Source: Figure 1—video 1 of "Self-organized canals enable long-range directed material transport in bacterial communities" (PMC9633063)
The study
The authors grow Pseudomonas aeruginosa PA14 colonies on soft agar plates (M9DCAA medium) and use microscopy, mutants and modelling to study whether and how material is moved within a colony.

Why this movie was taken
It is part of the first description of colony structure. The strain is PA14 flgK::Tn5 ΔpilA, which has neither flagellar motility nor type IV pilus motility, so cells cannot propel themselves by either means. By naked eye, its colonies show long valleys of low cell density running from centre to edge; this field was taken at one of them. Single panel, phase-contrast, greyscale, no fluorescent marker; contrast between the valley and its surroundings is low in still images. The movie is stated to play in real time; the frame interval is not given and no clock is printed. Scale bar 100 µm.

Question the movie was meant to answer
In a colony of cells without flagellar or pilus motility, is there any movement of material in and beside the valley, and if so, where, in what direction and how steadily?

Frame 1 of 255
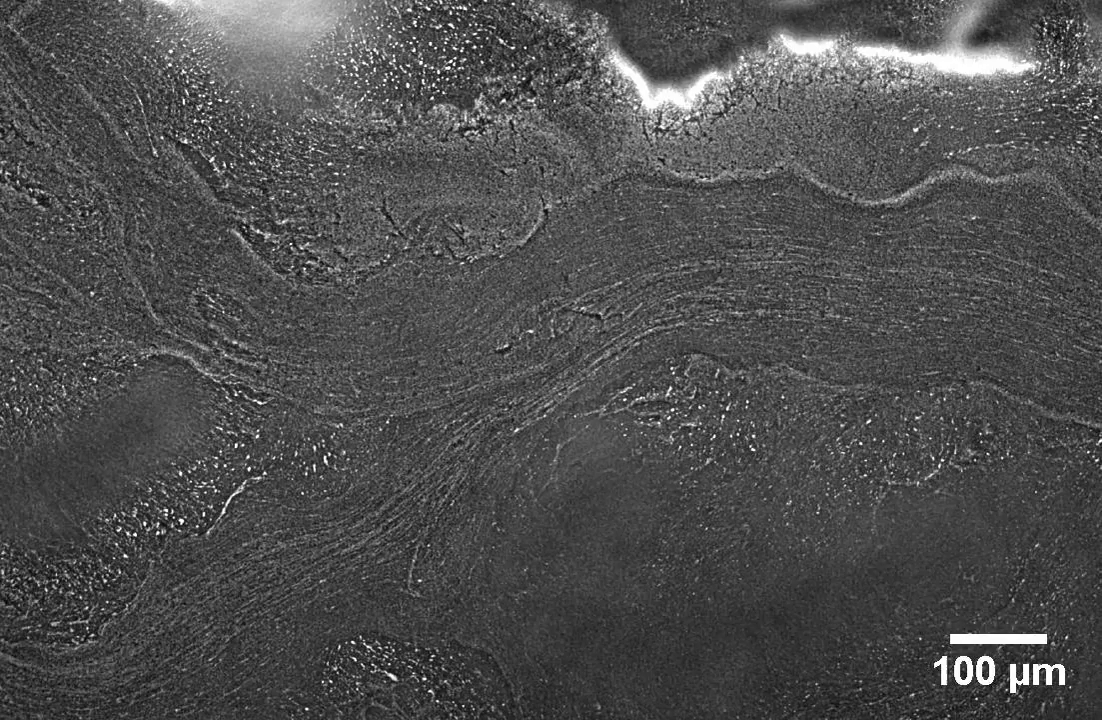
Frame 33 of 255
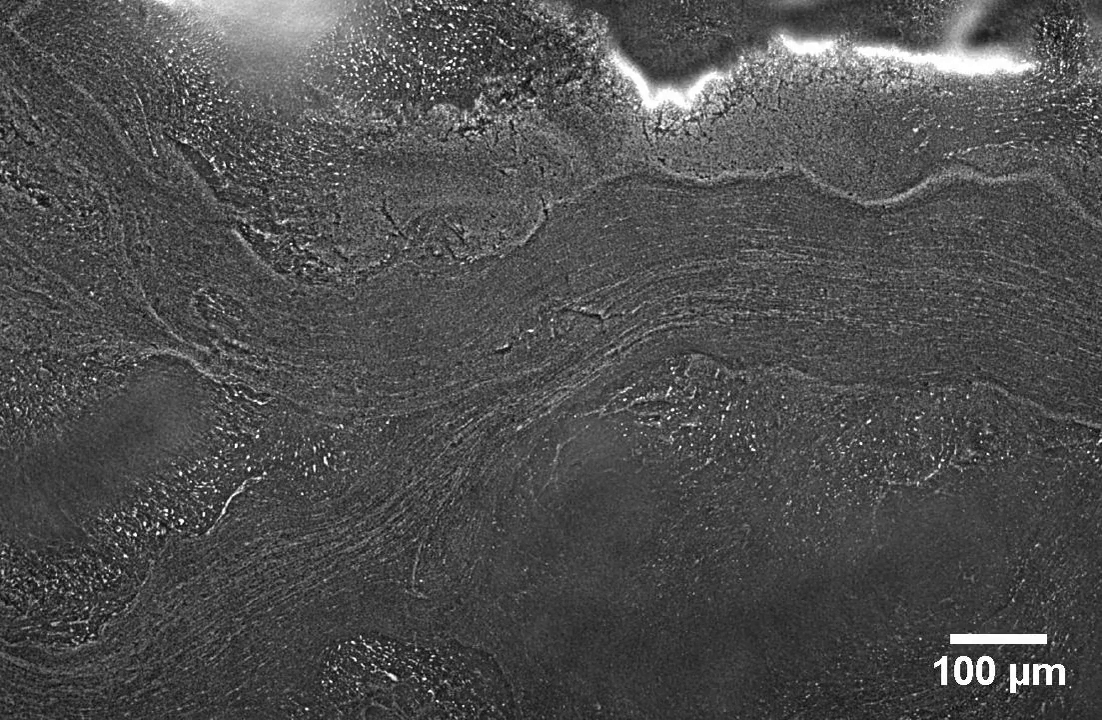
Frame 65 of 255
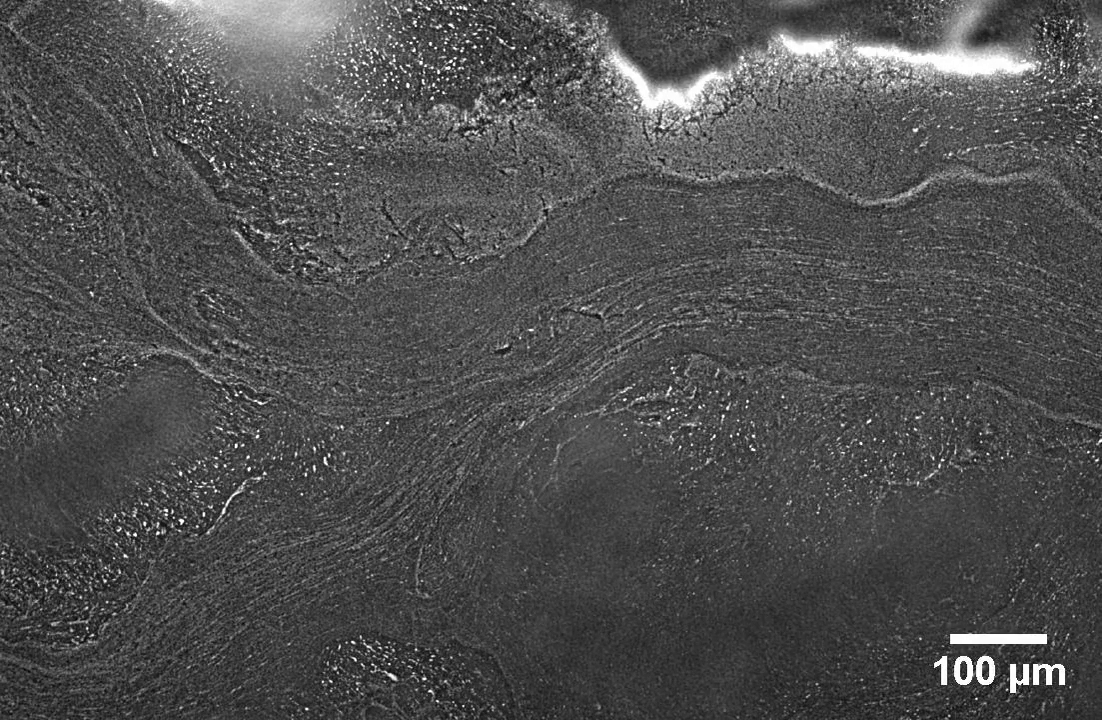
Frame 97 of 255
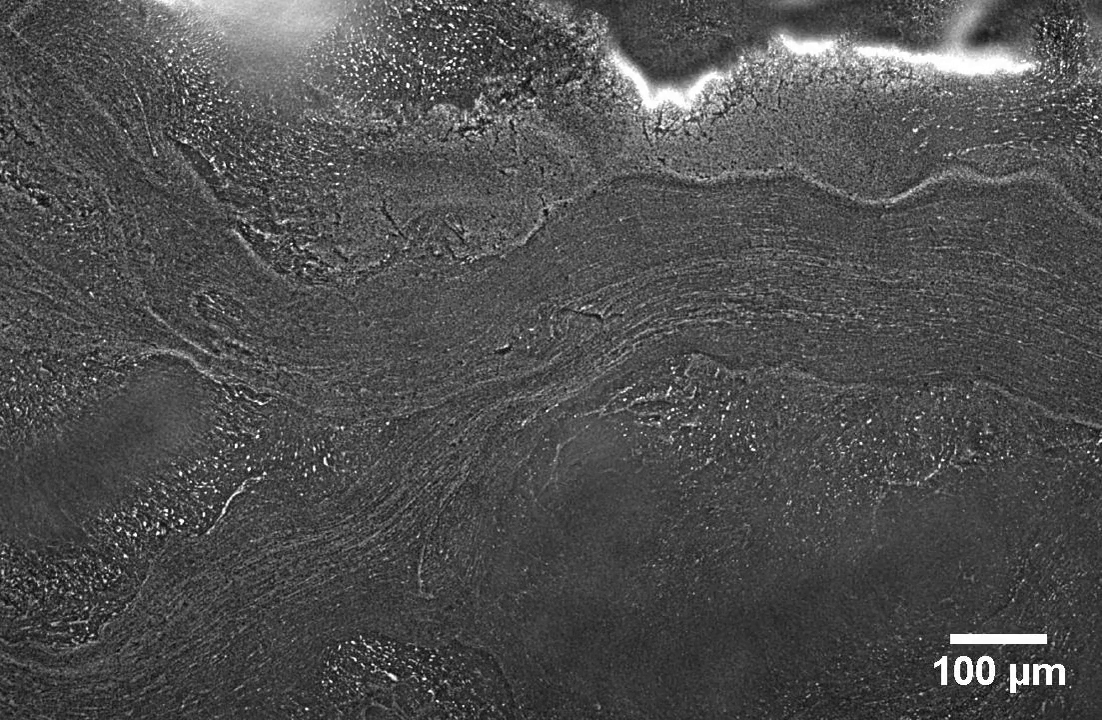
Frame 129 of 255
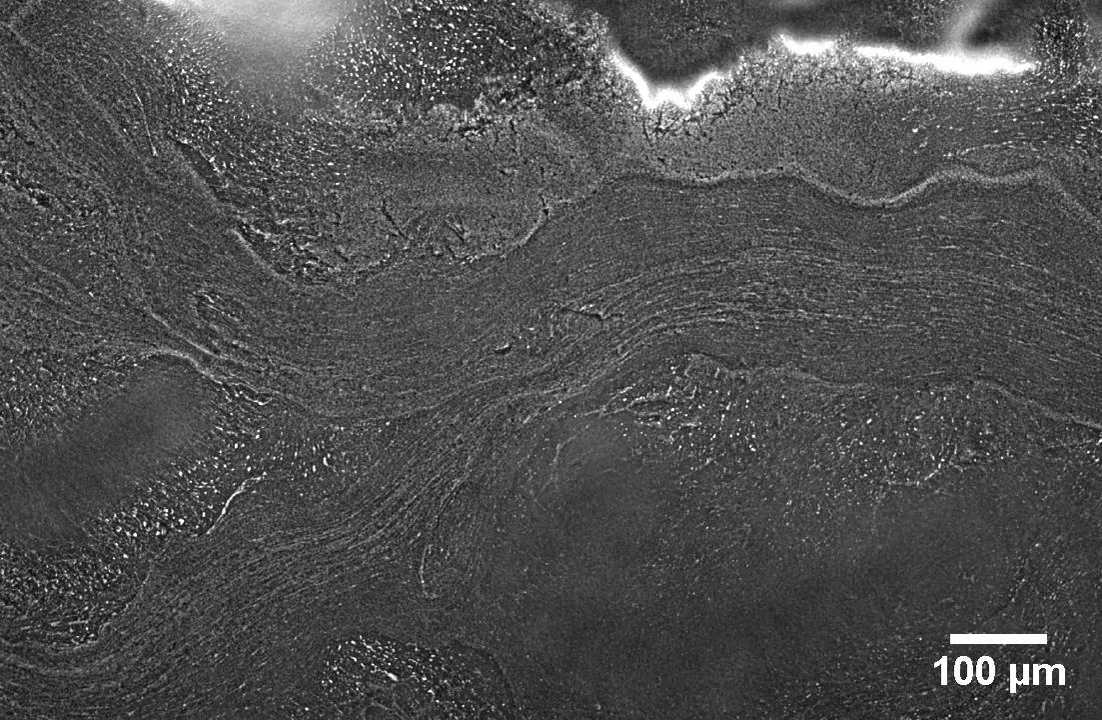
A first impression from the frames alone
The canal leaks sideways into the neighbouring pocket and pushes a loose strand ahead of the leak. Seen: a thin curved strand drifts about 13–25 µm away from the lower arm during the movie, slowing as it goes. Slow fluid leaves the arm sideways toward the pocket at about 0.08 µm per frame (earlier measurements). Most other borders hold. Inference: the stream may be widening or starting a side branch through a weak, poorly bound part of the bank, so this may be how a canal network remodels. The strand may be a matrix thread or a line of cells marking the front of the invading fluid. The slowing could mean back-pressure or rising resistance in the pocket.

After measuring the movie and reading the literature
A slow side stream skirts a still pocket
In one movie of a colony of bacteria that cannot move themselves, a slow stream leaves one arm of the main channel, turns along the edge of a mostly still pocket and splits in two, while a bright strand beside it drifts 14–25 µm toward slower material.

Two tests came out against simple stories. Flow into the pocket was not found, and the strand is not a plain passive tracer.

The first reader saw a thin strand leave the lower arm, slowing, and read it as the canal leaking into the neighbouring pocket and pushing the strand ahead. The drift is real: 6 of 6 rows of the strand moved right by 14–25 µm and slowed by 39–59%, with 0.25 px or less of stage drift and no reversal in the last 40 frames. It is one strand in one movie.

The lateral flow is real too. With the static image removed, material leaves the lower edge of the arm, runs right below the strand's tip and divides at the pocket wall. One part turns up and rejoins the canal; the other turns down and leaves the frame. Both arms are tributaries flowing into the trunk, as Figure 1E shows. The pocket itself barely moves: 22 of 25 windows shifted less than half a pixel, with an injected shift recovered in 25 of 25, and the windows that did move were far from the leak. Clear fluid without specks could still pass unseen, and the wall position is uncertain because two threshold choices gave shifts of 11–14 px.

Specks ahead of the strand were slower in 122 of 139 tracks, so it moves into slower material. Behind it the picture changes: early, 37 of 40 specks were slower than the strand; late, 24 of 38 were faster. The strand may be pulled or tethered, or tracking may mix in static texture. The wedge ahead is squeezed sideways in 10 of 12 measurements and drawn out upward in 7 of 9, which need not mean compaction.

Rising resistance is not ruled out. Inflow fell about 20% and 7 of 10 side-stream points were slower at the end, though four of those by less than 10% and one rose 1.68-fold. A point just upstream of the strand held steady. Cause and strand composition are untested; they need staining and a mutant.

The side streams are present from frame 1 and the arm did not measurably widen, so remodelling is not shown. In 0 of 5 other movies was a drifting strand seen; slow marginal streams appear in 1 of 5, none in this strain. The source paper, the nearest work opened, already says canals split, merge and widen by flushing cells. What is left as new is a measured detail of one field.

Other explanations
1. Invasion of the pocket pushing a front. For: lateral outflow, and the strand early moved faster than 37 of 40 specks behind. Against: 22 of 25 pocket windows still. The moving-zone edge shows net fits of -2.3 to +4.8 px at threshold 1.6 over five row bands, but +11 and +14 px in two bands at threshold 2.0, and one band has scatter up to 24 px, so slow wall movement is not excluded. About 12%.
2. Back-pressure or rising resistance of the leak. For: inflow down about 20%, one point (410,615) down to 0.54, fixed-point strand-zone speed 0.076 to 0.031. Against: the point (392,565) held at 0.075–0.090 and (455,628) rose from 0.127 to 0.162; exits did not fall together. About 20%; cannot be ruled out.
3. Arm widening or a new side branch. For: strand displacement, and the paper's widening by flushing. Against: side streams are there from frame 1; no widening in the transect. About 15%.
4. Drift, focus or contrast. Against: 0.25 px or less drift, specks move. Under 2%.
5. Elastic, reversible strand, perhaps tethered. For: strand and neighbouring specks differ in speed. Against: no reversal in 6 of 6 rows; clip too short. About 10%.

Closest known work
Nearest, opened: PMC9633063 (the source). Same colony and movie; merging, splitting and widening of canals in words. Left as new: only the measured course of one slow side stream around one pocket, and one drifting strand.
PMC9629828 (opened): Insight, no such detail.
PMC4538384 (opened, passages): Pseudomonas fluorescens flocs are advected, attach to pillars and are sheared into filaments in creeping flow. Same: soft biomass deformed by flow. Differs: pumped device with pillars.
PMC6470179, PMC4613199 (abstracts from search only): swimmer-driven colony flows; surfactant film flow.
Searches in checks showed nothing on canal banks.

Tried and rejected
PIV without removing the static image locked near zero. A ridge trace of the strand's upper part jumped between streaks, so upward lengthening is not claimed. Flux across x=510 includes the ends of both side streams and is not used. My earlier claims that the strand shares the speed of specks behind it, that the side stream did not slow, and that the wedge is compacting were narrowed after checks. Speck tracks may include some static background (25 of 262 tracks below 0.01 px/frame) and PIV is biased low where static texture shows through, so the early speed difference is uncertain. Speeds in µm/s not given: 50 fps is stated for the shear-banding recordings, not this file.

